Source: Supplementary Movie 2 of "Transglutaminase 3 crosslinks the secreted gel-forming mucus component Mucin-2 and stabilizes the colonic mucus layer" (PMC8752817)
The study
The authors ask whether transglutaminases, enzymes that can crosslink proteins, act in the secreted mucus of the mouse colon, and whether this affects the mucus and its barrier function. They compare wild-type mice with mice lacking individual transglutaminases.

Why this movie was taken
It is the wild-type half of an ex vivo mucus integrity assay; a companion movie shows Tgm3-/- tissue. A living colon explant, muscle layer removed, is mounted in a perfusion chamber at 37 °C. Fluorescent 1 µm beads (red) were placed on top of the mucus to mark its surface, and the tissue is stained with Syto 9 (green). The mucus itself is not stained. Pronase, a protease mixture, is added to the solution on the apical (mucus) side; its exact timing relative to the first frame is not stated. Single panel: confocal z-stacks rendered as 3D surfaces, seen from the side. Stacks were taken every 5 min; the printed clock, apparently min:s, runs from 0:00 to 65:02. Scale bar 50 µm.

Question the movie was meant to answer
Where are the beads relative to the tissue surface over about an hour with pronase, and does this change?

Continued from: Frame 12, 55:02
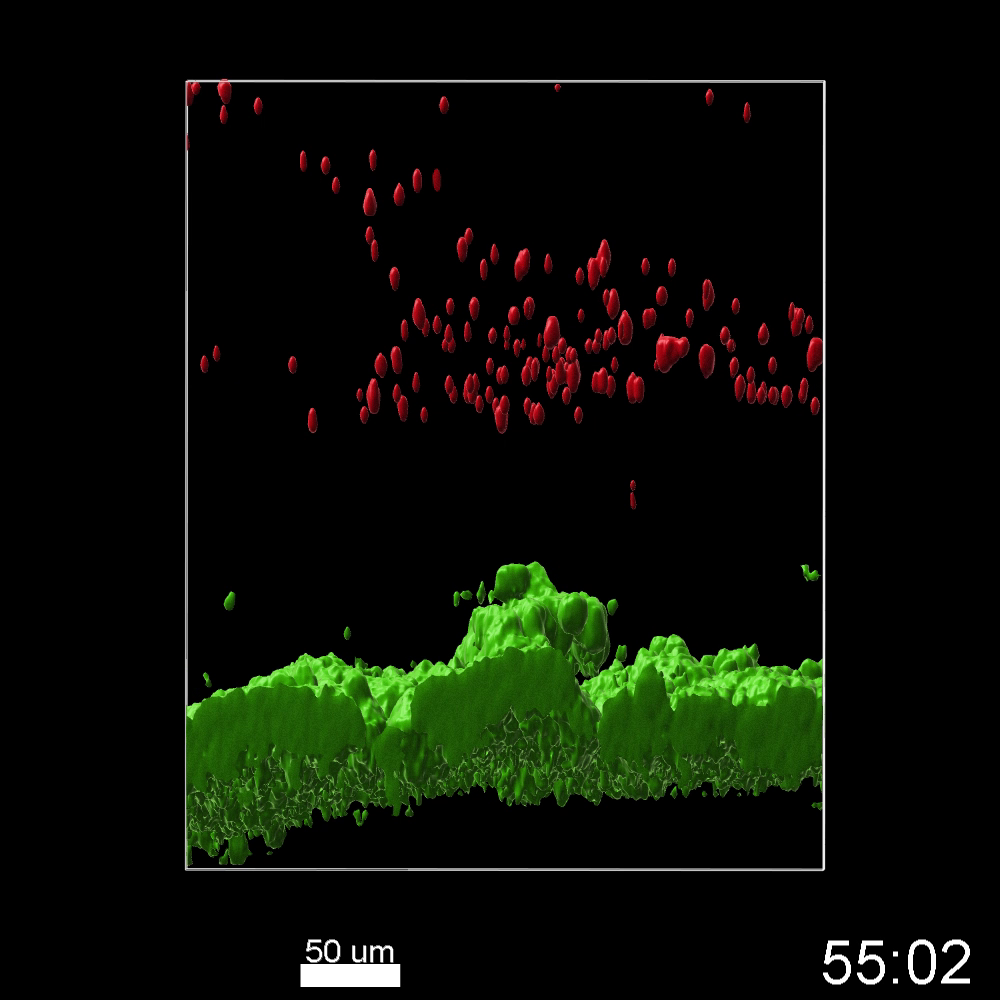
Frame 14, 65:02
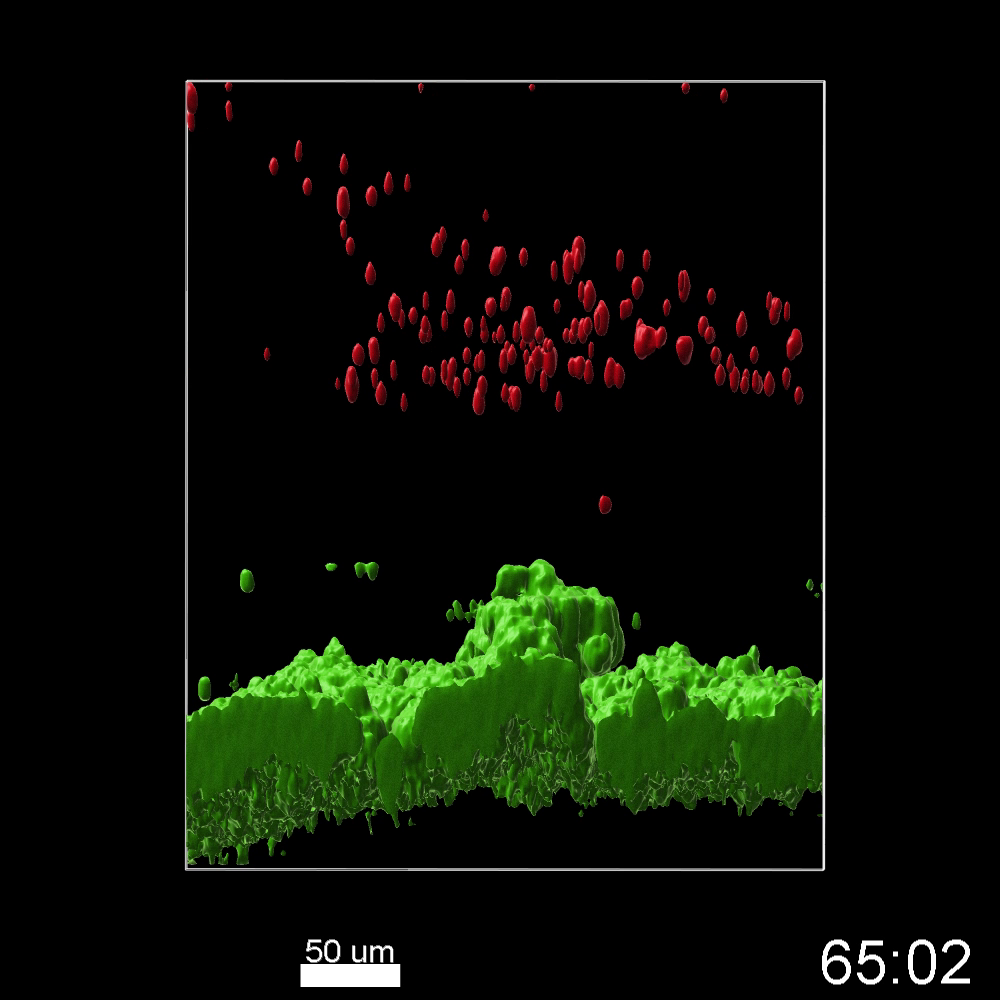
The mucus still excludes the bead band at about an hour. The lower clumps rise 5–8 µm, mostly in the last five minutes, the band's upper part rises only 2–3 µm, and the string of beads above it sinks slightly, so the whole band lifts while compacting from below. Clumps keep their arrangement as they slide about 12 µm together, so the outer gel remains connected. Clearance is now roughly 120–130 µm over most mucosa and at most about 75 µm over the bulge, whose top still meets the rendering limit.

The low pair separates, then appears as one broader object, merged or overlapping. It drifts sideways about as far as the band but does not rise with it, staying near 80 µm above the neighbouring mucosa and only about 40 µm above the bulge's flank in this view. That weakens the case for progressive penetration, though the mucus around it seems to move separately from the band.

The bulge's cleft flank becomes steeper and advances about 5–7 µm, with a rounded body low on its face, suggesting continued epithelial detachment. Small stained bodies newly appear over neighbouring tissue, probably shed material drifting in.

Barrier function thus outlasts apparent epithelial damage here. Protease-resistant crosslinks could explain this, but so could incomplete digestion, disulfides holding cut mucin together or fresh secretion, and wild-type tissue alone cannot tell them apart.

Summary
The colon explant keeps particles away from its epithelium with an attached mucus gel, a Muc2 network secreted by goblet cells. Initially, most beads lay about 70–150 µm above the tissue. By 5:00 the gap widened, mainly because the stained tissue sank. From 15:00 to 25:01 the outer gel spread upward unevenly; pronase may have loosened it, but normal mucus growth of about 2 µm per minute (PMC11045866) would suffice for the main band. Beads could hardly be matched between the first two stacks, but the field moved more and more as one unit later, and most beads kept their arrangement from 30 minutes on. Later height changes were small and partly reversed, so the network did not fall apart.

The epithelium fared worse. Shed-looking columns broke up by 10:00 and were mostly gone by 15:00, leaving isolated bodies that thinned out late. Between 35:01 and 45:01 a patch about 75 µm wide bulged upward, and by 65:02 its overhanging, cleft flank suggested cells peeling away. The beads nevertheless remained about 120–130 µm above most mucosa and at most 75 µm above the bulge. Stained material is cut off at one fixed level throughout, so the bulge's full height and any shed cells higher in the mucus are hidden. Proteolysis, secretion and mechanical stress could all contribute; the movie cannot separate them.

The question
The beads stayed well above the tissue and the main band did not move closer over about an hour with pronase. Its lower edge was roughly 70–80 µm from the general surface at 0:00, 125 µm at 10:00, about 110–115 µm at 35:01–45:01 and 120–130 µm at 65:02, close to the 115 µm reported for untreated wild-type mucus in another study (PMC4498832). One or two low beads came 15–25 µm closer to nearby mucosa between 35:01 and 50:01, then held at about 80 µm, so slight local penetration is possible. The movie answers the positional question clearly for this explant; 0:00, 10:00, 45:01 and 65:02 show it best. In the companion Tgm3-/- movie the gap falls from about 140 µm to 35 µm by 45 minutes and the last beads lie near the tissue, so the assay can show collapse. That contrast fits a role for Tgm3 in pronase resistance, but one explant of each kind without untreated controls cannot establish it.

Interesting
1. A string of beads rose far above the band until 35:01 and then kept its pattern to 65:02. A connected gel strand may have been lifted or swollen locally. Connection is fairly sure, the cause uncertain. Track beads in lectin-labelled mucus with and without pronase, and with flow stopped.

2. The epithelium bulged and seemed to detach while bead exclusion persisted. Pronase may cross mucus that stops 1 µm particles, or the explant may be contracting or dying; rounded bodies also appear above the Tgm3-/- tissue. Deformation is clear; detachment is probable. Test with inactivated pronase, a fluorescent protease substrate, junction markers and viability dyes.

3. Shed-looking bodies near the tissue fragmented, cleared and sometimes moved opposite to the beads, while outer clumps stayed together. Near-tissue mucus may loosen or flow separately. Confidence is low, because lost staining and the flat rendering cutoff could mislead. Place beads at several mucus depths and measure their motion, alongside labelled epithelial membranes.

